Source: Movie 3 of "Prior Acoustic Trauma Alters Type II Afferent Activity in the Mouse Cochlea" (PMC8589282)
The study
The authors use two-photon calcium imaging in excised mouse cochleas to ask how type II afferent neurons and surrounding epithelial cells behave when a small spot of the organ of Corti is destroyed with a laser, at different ages and after loud noise.

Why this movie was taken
It is an example from the noise-exposed group. The adult Th2A-CreER;GCaMP6f mouse was exposed to noise (110 dB broadband, 2 h) 7 days before imaging. In this line the calcium sensor GCaMP6f (green, brighter when calcium rises) is expressed in type II afferents, mainly towards the cochlear apex. Weaker fluorescence not due to GCaMP6f can also appear; the authors use it as an indirect sign of epithelial cell activity. Single panel; images every 80 ms, played 20× faster. Imaging stops during the laser pulse, aimed at outer hair cells; the word "ablation" then appears top left for 2 s. No scale bar or clock is visible in the frames supplied.

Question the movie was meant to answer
Does fluorescence in neurons and surrounding tissue change over the recording in a noise-exposed cochlea given a laser wound, and if so where and when?

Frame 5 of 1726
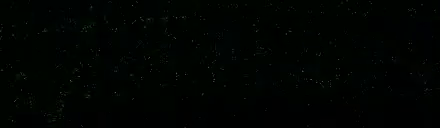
The tissue is an excised adult organ of Corti, where outer hair cells sit among supporting cells such as Deiters' and pillar cells. Outer hair cells mainly amplify sound-driven vibration. Beneath them run type II afferents, the sparse, unmyelinated minority of cochlear sensory neurons; each crosses the tunnel of Corti, turns toward the base and contacts many outer hair cells. In other work, hair-cell glutamate excites these neurons only weakly, whereas ATP, which ruptured cells release, excites them strongly, hence the idea that they signal damage. ATP can also set off calcium waves through supporting cells via purinergic receptors and IP3-driven store release.

The laser will kill a few cells and test whether this alarm still works a week after noise that may already have injured hair cells and remodelled the epithelium. GCaMP6f would report calcium entry into type II fibres; weaker, non-GCaMP fluorescence could hint at epithelial activity.

For now the tissue appears quiet, with no ablation label yet. Only scattered specks, probably detector noise, rise above a nearly black field, and no continuous fibre or cell outline stands out. GCaMP6f is dim at resting calcium, so this darkness fits silent type II neurons but cannot distinguish them from fibres that are unlabelled, lost or out of focus.

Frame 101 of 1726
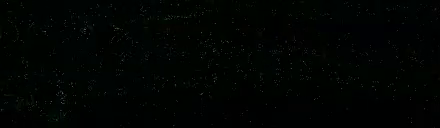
The organ of Corti stays at rest, with no ablation label, no calcium rise and no spreading signal in the epithelium. Single specks come and go like photon noise, but summed over the interval they gather into fixed, faint structures: outlines of cells, a cluster of tissue at one end of the dark border, and a thin line with separate bright beads farther along it, running between cell rows on the side away from that border.

The line is up to about three times brighter than the tissue beside it. It is probably a type II fibre glowing weakly at resting calcium, although autofluorescence along a row of cells could look similar.

Neither the line nor the tissue changes in brightness, which gives a useful pre-wound baseline. If noise had left cells here leaking ATP strongly a week later, one might expect spontaneous flashes or waves; none is visible, although small calcium changes in thin fibres could be lost at such low signal.

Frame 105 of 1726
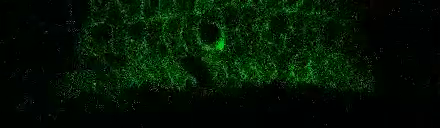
The epithelium is answering what is almost certainly the laser wound. At one step, tissue across about two-thirds of the field becomes some ten times brighter as displayed, while cells farther out along the organ stay at their baseline level, so a change in excitation or display is unlikely. In a companion recording from this study the word "ablation" comes up at just such a jump, though no label appears here. In other work on this preparation, camera saturation hid the first 9 s after the pulse (PMC10899329), which would explain why no origin or front is seen: the response has already spread.

The broad signal surrounds dark, rounded profiles, probably outer hair cells or vacated spaces outlined by supporting cells. It is probably the weak non-GCaMP fluorescence that marks epithelial activity, since a cochlea without GCaMP brightens in the same way. One especially dark profile has a compact bright patch at its rim that strengthens over the next frames, probably the edge of the laser burn; no distinct fibre stands out from the lit tissue.

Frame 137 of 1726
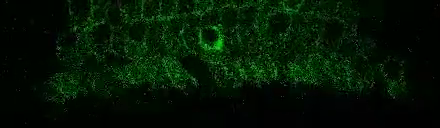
The epithelium's response is travelling along the organ of Corti, away from the wound in both directions. Its front moves about one cell width on one flank and nearly two on the other, recruiting tissue that was still at baseline, mainly in the cell band beside the dark border, and outlining another rounded cell or space at one far end. The middle stays about equally bright. That pattern suggests activity passing between supporting cells, probably through ATP and IP3-driven calcium release; a focus shift fits poorly, because the cell outlines already visible do not move or change.

The brightest profile also changes: its compact patch persists while the rim brightens into a fuller ring and the dark centre shrinks. As the most intense spot, it is probably the laser burn. It could be an injured cell whose cytoplasm is filling with signal, or neighbours closing around it; one optical plane cannot separate these. No distinct type II fibre stands out, so the spreading signal looks epithelial rather than neuronal.

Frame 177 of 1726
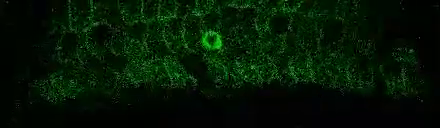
One cell profile is closing inward while its neighbours hold their shape. Its patchy rim first becomes a complete, more even ring, then the dark centre narrows steadily to a small pit. The ring's outer edge also draws in, so signal filling the cytoplasm cannot be the whole story: the structure itself is probably shrinking or being squeezed. In other work, dying hair cells constrict at the apex and supporting cells reseal the epithelium; collapse of the injured cell itself would also fit. Focus drift through a tapering cell is less likely, because nearby dark profiles and the elongated gap beside it change little.

This is probably the laser target, because its bright patch was already there when the tissue first lit and is the most intense spot in the field, although no label confirms it. The epithelial wave keeps advancing on both flanks, by less than a cell width on each. Outward movement on both sides while the cell outlines stay still argues against drift, and the slowing is what a spreading damage response would show. No distinct type II fibre lights up.

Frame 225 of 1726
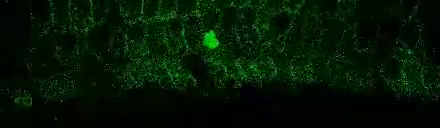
The injured profile has now closed completely: its pit narrows, vanishes about two-thirds of the way through the interval, and leaves a compact, irregular, bright body smaller than the original ring. The neighbouring elongated gap stays open, so this is still local. The pace is uncertain, because the interval between movie frames is not shown: closure since the tissue first lit took somewhere between about ten seconds and a little over a minute. Even the slow end is quick for sealing by supporting cells, whose finished scars in other work are described a day or more after injury (PMC5602105). I lean toward an injured cell collapsing and condensing, though squeezing by neighbours may contribute.

The epithelial wave is still travelling outward. It reaches the edge of the field on one flank, little more than a cell width farther on, while on the other a separate cell-sized patch lights as tissue nearer the middle starts to fade. Brightening at the front with fading behind it is what a travelling response would produce, and the still outlines make drift unlikely. No distinct type II fibre lights up.

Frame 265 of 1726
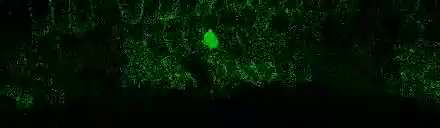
The injured cell has finished most of its collapse and is now only settling. Its lobed remnant becomes a smoother oval in the same place, still very bright, with no fragments or blebs leaving it. This fits condensation of dying-cell contents, which would concentrate any fluorescent material, better than a reversible calcium transient, which should fade. Neighbours may still be compressing it, but their borders cannot be resolved, and the elongated gap beside it remains open, so any sealing is confined to this one site.

The epithelial wave is still moving outward, with a faded zone opening behind it. On one flank the outermost cells in view reach about their greatest brightness while tissue nearer the middle loses well over half of its signal; on the other, the patch near the end of the field grows a little and the front moves about another cell width. Each group of cells therefore brightens and recovers later than the group nearer the wound, which fits activity relayed between supporting cells. Tissue around the remnant stays lit. No distinct type II fibre lights up.

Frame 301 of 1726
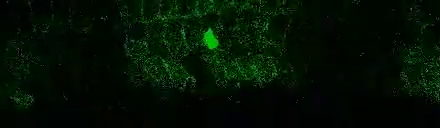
The collapsed cell persists as a condensed remnant, with little further change. Its body stays very bright and in place, tapering toward a dimmer tip that was already present, and its area does not change beyond frame-to-frame flicker. This interval lasts about three seconds if every movie frame is one 80 ms image, and longer if images were dropped. GCaMP6f normally dims within about a second once calcium falls, so such steady brightness suggests either calcium that the cell can no longer clear or, more probably, concentrated non-GCaMP fluorescence in dying material.

The epithelium now carries its signal in two places, around the remnant and at the far ends of the field, while the tissue between them loses about half of what remained. The far cells, reached last, still hold their brightness, and the outermost strip on one flank is only now peaking. That order fits a travelling response whose trailing edge is moving outward, rather than bleaching or compression, which should not spare the most recently lit cells. No distinct type II fibre lights up.

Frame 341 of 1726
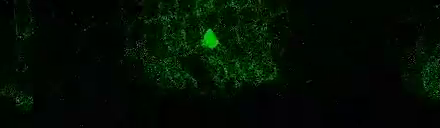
The epithelium is still recruiting distant cells even as those nearer the wound recover. On the flank beyond the open gap, a cell outline at the far end of the field, away from the dark border, brightens by more than half, while on the opposite flank the lit strip narrows from its inner side as its trailing edge moves outward. Tissue midway along the organ has nearly returned to baseline. Weak signal around the remnant is holding better, thinning mainly in the band beyond the gap, and still outlines dark, rounded profiles, probably hair cells or their vacated places. A response relayed from cell to cell would leave this pattern, with the last cells reached recovering late; the cells close to the wound also stay active for longer, perhaps because they are exposed to more ATP or are themselves damaged.

The collapsed cell keeps its size, place and brightness, with only small flickers in outline, as expected if the signal comes from trapped or concentrated material rather than repeated calcium entry. The gap has not closed, so there is still no sign of wider tissue sealing, and no distinct type II fibre lights up.

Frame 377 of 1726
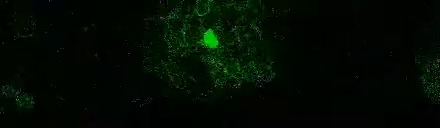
The epithelium keeps losing its weak signal while the collapsed cell stays bright. The loss builds gradually and is strong in the cells bordering the open gap on the side away from the remnant, so the gap's outline dissolves into dark tissue. Its borders have probably faded rather than the gap having widened, because cells on its other side still mark the edge. Cells at a similar distance on the opposite flank fade too, and the distant outline that lit last is dimming again. Recovery that reaches the outer cells first and moves toward the wound fits subsiding supporting-cell activity better than bleaching, which should act on all lit cells together.

The remnant remains a compact, pointed body, and its small changes of outline are no larger than flicker, so its collapse appears complete for now. A curved, cell-sized rim shows at the epithelium's margin only at the end, too briefly to call a response. No ablation label has appeared, and no distinct type II fibre lights up.

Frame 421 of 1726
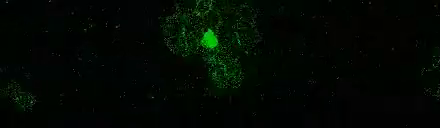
The epithelium's weak signal is now withdrawing toward the collapsed cell. The outlying cells on both flanks go dark over roughly the first half of the interval, leaving two lobes beside the remnant and a tongue of tissue running from it toward the dark border. These cells were all about equally bright early on, so even dimming of a signal strongest near the injury would not produce this retreat; each cell seems to recover at its own time, the ones nearest the wound last. Lingering ATP or direct damage close to the burn could prolong their activity. Bleaching fits poorly, because neighbours under the same illumination fade at quite different times.

The far patches, reached last by the outward response, also weaken, one much more than the other. The remnant keeps its teardrop shape and brightness. That steadiness is only modest evidence for trapped material, because its core looks saturated and could hide a moderate fall. The curved rim at the margin did not last, and no distinct type II fibre lights up.

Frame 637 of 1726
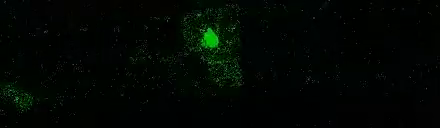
The epithelium finishes most of its first decline early, then settles into a weak plateau around the collapsed cell. Remaining signal on both sides of the remnant fades in roughly the first third of the interval, as does the last trace in the far patch on the flank away from the gap. After that, a halo around the remnant and a tongue extending from it persist. The tongue is probably too long to be glare from the remnant, so nearby supporting cells may still be active or simply damaged and more fluorescent.

The far patch on the gap's side does not share the loss: it slowly recovers and reaches a new high for this interval near the end. Cells there may be cycling on their own, well away from the wound.

Where the epithelium has gone dark between these places, the thin beaded line seen before the wound is still faintly present in the summed signal, with no surge. If it is a type II fibre, it is not responding now. The remnant keeps its teardrop shape, with changes barely beyond flicker.

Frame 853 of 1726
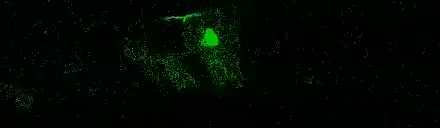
A type II afferent is probably responding for the first time since the wound. Late in the interval a thin process with a short side spur switches on between cell rows beside the remnant, along the line that was already faintly present before the wound. A brief flash at the spur alone comes some 35 frames earlier; then the spur brightens and within about six frames the signal fills the process, reaching farther away from the remnant. That is too fast for axon growth, and because the line has not moved and nearby cells do not jump with it, focus drift fits poorly. It looks like calcium entering an existing fibre. In other work, such delayed responses to a cochlear wound are more common after noise damage (PMC10899329), but one recording cannot show that noise caused this one.

The epithelium beyond the open gap also regains its signal. The cells beside the gap's far side rise slowly, and a neighbouring patch farther out rises more sharply about two-thirds of the way through, so supporting cells are probably entering a second, uneven round of activity. The far patch on the same flank dims, so this is not a general rise in brightness. The gap itself stays dark, and the remnant is very slightly larger.

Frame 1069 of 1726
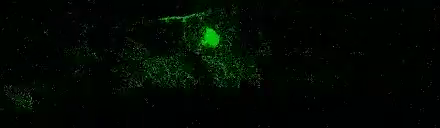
The type II afferent is probably firing off repeated calcium rises. The process dims within a few frames of switching on, brightens again over most of its length for some 75 frames, fades back from its far end, and then relights abruptly near the end of the interval. The spur nearest the remnant stays bright throughout, so calcium may remain raised there while the rest of the fibre recovers. The epithelium beside it does not flicker in step, which argues against focus, display or a cell border hovering near threshold. ATP from damaged or active epithelium could drive each rise; in other work, delayed responses in noise-damaged cochleas can repeat (PMC10899329).

The epithelium's second response continues more slowly. The cells beyond the open gap brighten and stay lit, and late in the interval their band broadens on the outer side while a few cells beyond the remnant's other flank also appear. The far patch brightens early and stays up, so its earlier dimming was temporary. No front links these places, so supporting cells may be cycling locally. The gap stays dark. The remnant is slowly enlarging, and no ablation label has appeared.

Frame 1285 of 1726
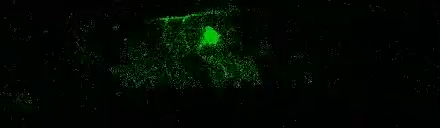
The probable type II afferent keeps producing calcium rises, now increasingly merged. Its farther spur and the stretch between the spurs dim in the first third of the interval, brighten strongly, dip and brighten again, while the spur nearest the remnant stays lit. The dips become shallower, so calcium may be entering faster than the fibre clears it.

The epithelium's second response reaches cells that had stayed dark between the process and the band beyond the gap. They rise about two-thirds of the way through the interval, over some 40 frames, and then hold, with no matching jump in the fibre. Supporting cells may be joining one group at a time, with ATP one possible driver. The band beyond the gap thins and recovers as this happens, while the far patch fades, so the tissue is not simply brightening together. Faint strands below both spurs follow the walls of rounded cells that were outlined in the first response, so the strands are probably cell borders, even if the line they hang from is a fibre.

The gap stays dark. The remnant has grown by nearly a tenth and begins to bulge toward the gap: it is not inert, and may be swelling or drawing in bright material from its neighbours.

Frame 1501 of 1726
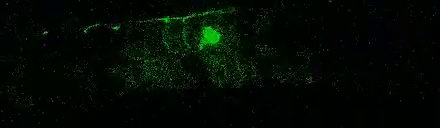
The type II afferent now responds along a much greater length. Within the first half of the interval, three separate beads well beyond the lit epithelium brighten close together in time, in step with the stretches of the process on both sides of its spurs. All sit where beads of the line were faintly present before the wound, so the signal is rising in an existing, in-focus fibre rather than growing or drifting into view. A shared rise over so many cell widths, most of it outside the active epithelium, is best explained by one neurite running along the organ between cell rows, brightest where it is thickest. The beads then stay bright without clear pulses, the middle one filling out into a short arc, so the earlier repeated rises have given way to a sustained calcium load.

The strands below the two spurs sharpen into curves, but they enclose rounded cells and are probably cell borders rather than branches toward outer hair cells.

The epithelium stays active without a front; the outer cells beyond the gap brighten with the fibre and then partly fade. The remnant grows again and extends a short tail toward the dark gap, perhaps swelling or spreading of its contents, or signal rising in a neighbour.

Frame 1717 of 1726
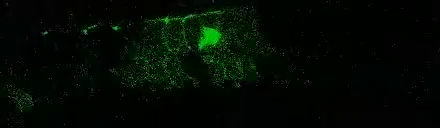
The type II afferent holds a sustained response as the recording nears its end. The process and its in-line beads keep their places and brightness, the middle bead strengthening slightly, without spreading or clear pulses. Since the same line was many times dimmer before the wound in the same position, this is probably persistently raised calcium rather than standing fluorescence brought into focus; saturation of the sensor or display could hide small pulses. The strands below the spurs still border rounded, dim cells and are probably cell edges.

The epithelium is responding unevenly. About halfway through the interval, tissue beside the remnant on the flank away from the gap brightens up to the process and holds, and cells on the other side follow. The far patch on the process's side also brightens and lasts, while tissue farther out on the opposite flank fades. Supporting cells may be answering at separate sites, perhaps to lingering ATP, but no front joins them, and the straight outer edge of the new area suggests compression shapes its apparent limit.

The remnant is about half as large again as when its collapse ended, with a clear tail toward the gap, which stays dark. No ablation label has appeared, so the laser pulse can only be inferred from the sudden first response.

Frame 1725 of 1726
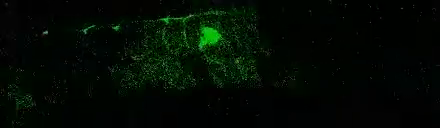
The collapsed cell, the epithelium and the probable type II afferent all end the recording essentially unchanged. These last frames may cover less than a second, since images were taken every 80 ms and the spacing of movie frames is not shown, so they are too short to tell a sustained calcium load from slow pulses. The afferent's separate bright beads hold their places and brightness, as they have since lighting up.

The strands below the spurs sharpen and blur only as much as the surrounding speckle, and still look like cell edges. The far epithelial patch stays within its usual flicker.

The dark gap stays open beside the remnant, which keeps its enlarged, tailed outline, so no wider sealing is visible by the end. The probable wound is marked only by the sudden first response. The movie therefore links these late signals to the wound by order rather than by cause, and without an unexposed cochlea it cannot assign them to the noise.

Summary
In the organ of Corti, outer hair cells amplify sound, supporting cells hold and seal the epithelium, and sparse type II afferents contact many outer hair cells. In other work, ATP from ruptured cells excites these afferents and drives supporting-cell calcium waves.

The interval between movie frames is not shown: the recording could last from about 2.3 min, if each frame is one 80 ms image, to about 19 min. Before frame 103 the tissue was nearly dark, though a thin beaded line, probably a type II fibre, was faintly present. Epithelial signal then jumped about tenfold over two-thirds of the field, almost certainly after the laser pulse. One bright, ring-shaped profile, probably the burn, closed by about frame 210. The epithelial response travelled outward to the field's edges by frame 290, and recovered from the flanks toward the wound by about 500. From about 750 separate groups of cells lit again. The fibre flashed near frame 817, switched on at 850, rose repeatedly until about 1300, and lit along its beads together near 1340–1375, staying bright to the end. The burn remnant grew by about half between 500 and 1725.

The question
Yes, fluorescence changes in both tissues. The epithelium has an early travelling response (frames 103 to about 500) that spreads along the organ and then recovers, and a late, patchy one (about 750 to the end) near the wound and at a far patch. The probable type II fibre shows a delayed response from about 817, some 700 frames after the jump, with repeated rises and then sustained brightness over a longer stretch. Its line did not move and neighbouring tissue did not flicker in step, so drift is unlikely.

Timing to the laser is inferred, because no ablation label appears, but a companion recording shows its label at the same kind of jump. Much of the early epithelial signal is probably non-GCaMP fluorescence: a cochlea without GCaMP also brightens suddenly, then fades back toward a burn that stays bright. In other work, delayed responses were about four times more likely in noise-exposed than control adult tissue (PMC10899329). This movie alone cannot show that noise caused its late signals.

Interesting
1. The fibre responds late and repeatedly (frames 817 to about 1300), then stays bright. Noise may have sensitised it, or late epithelial activity may release ATP onto it again. I am fairly confident that the rises are real and moderately confident that the line is a type II neuron. Purinergic blockers, a calcium-insensitive marker and unexposed controls would test this.

2. The epithelium lights again in separate cell groups without a front, after recovering from a travelling wave. Supporting cells may cycle locally, or the burn may keep leaking ATP. I am confident of the return, less so of the cause. Supporting-cell GCaMP, gap-junction blockers and ATP sensors would separate these.

3. The burned cell closes and condenses (frames 103 to 225), then slowly enlarges and sends a tail toward the neighbouring gap, which stays open. It could be collapse followed by swelling, or uptake by neighbours. I am confident of the shape changes, less so of the cause. Z-stacks with membrane, hair-cell and actin labels, plus a death dye, would help.

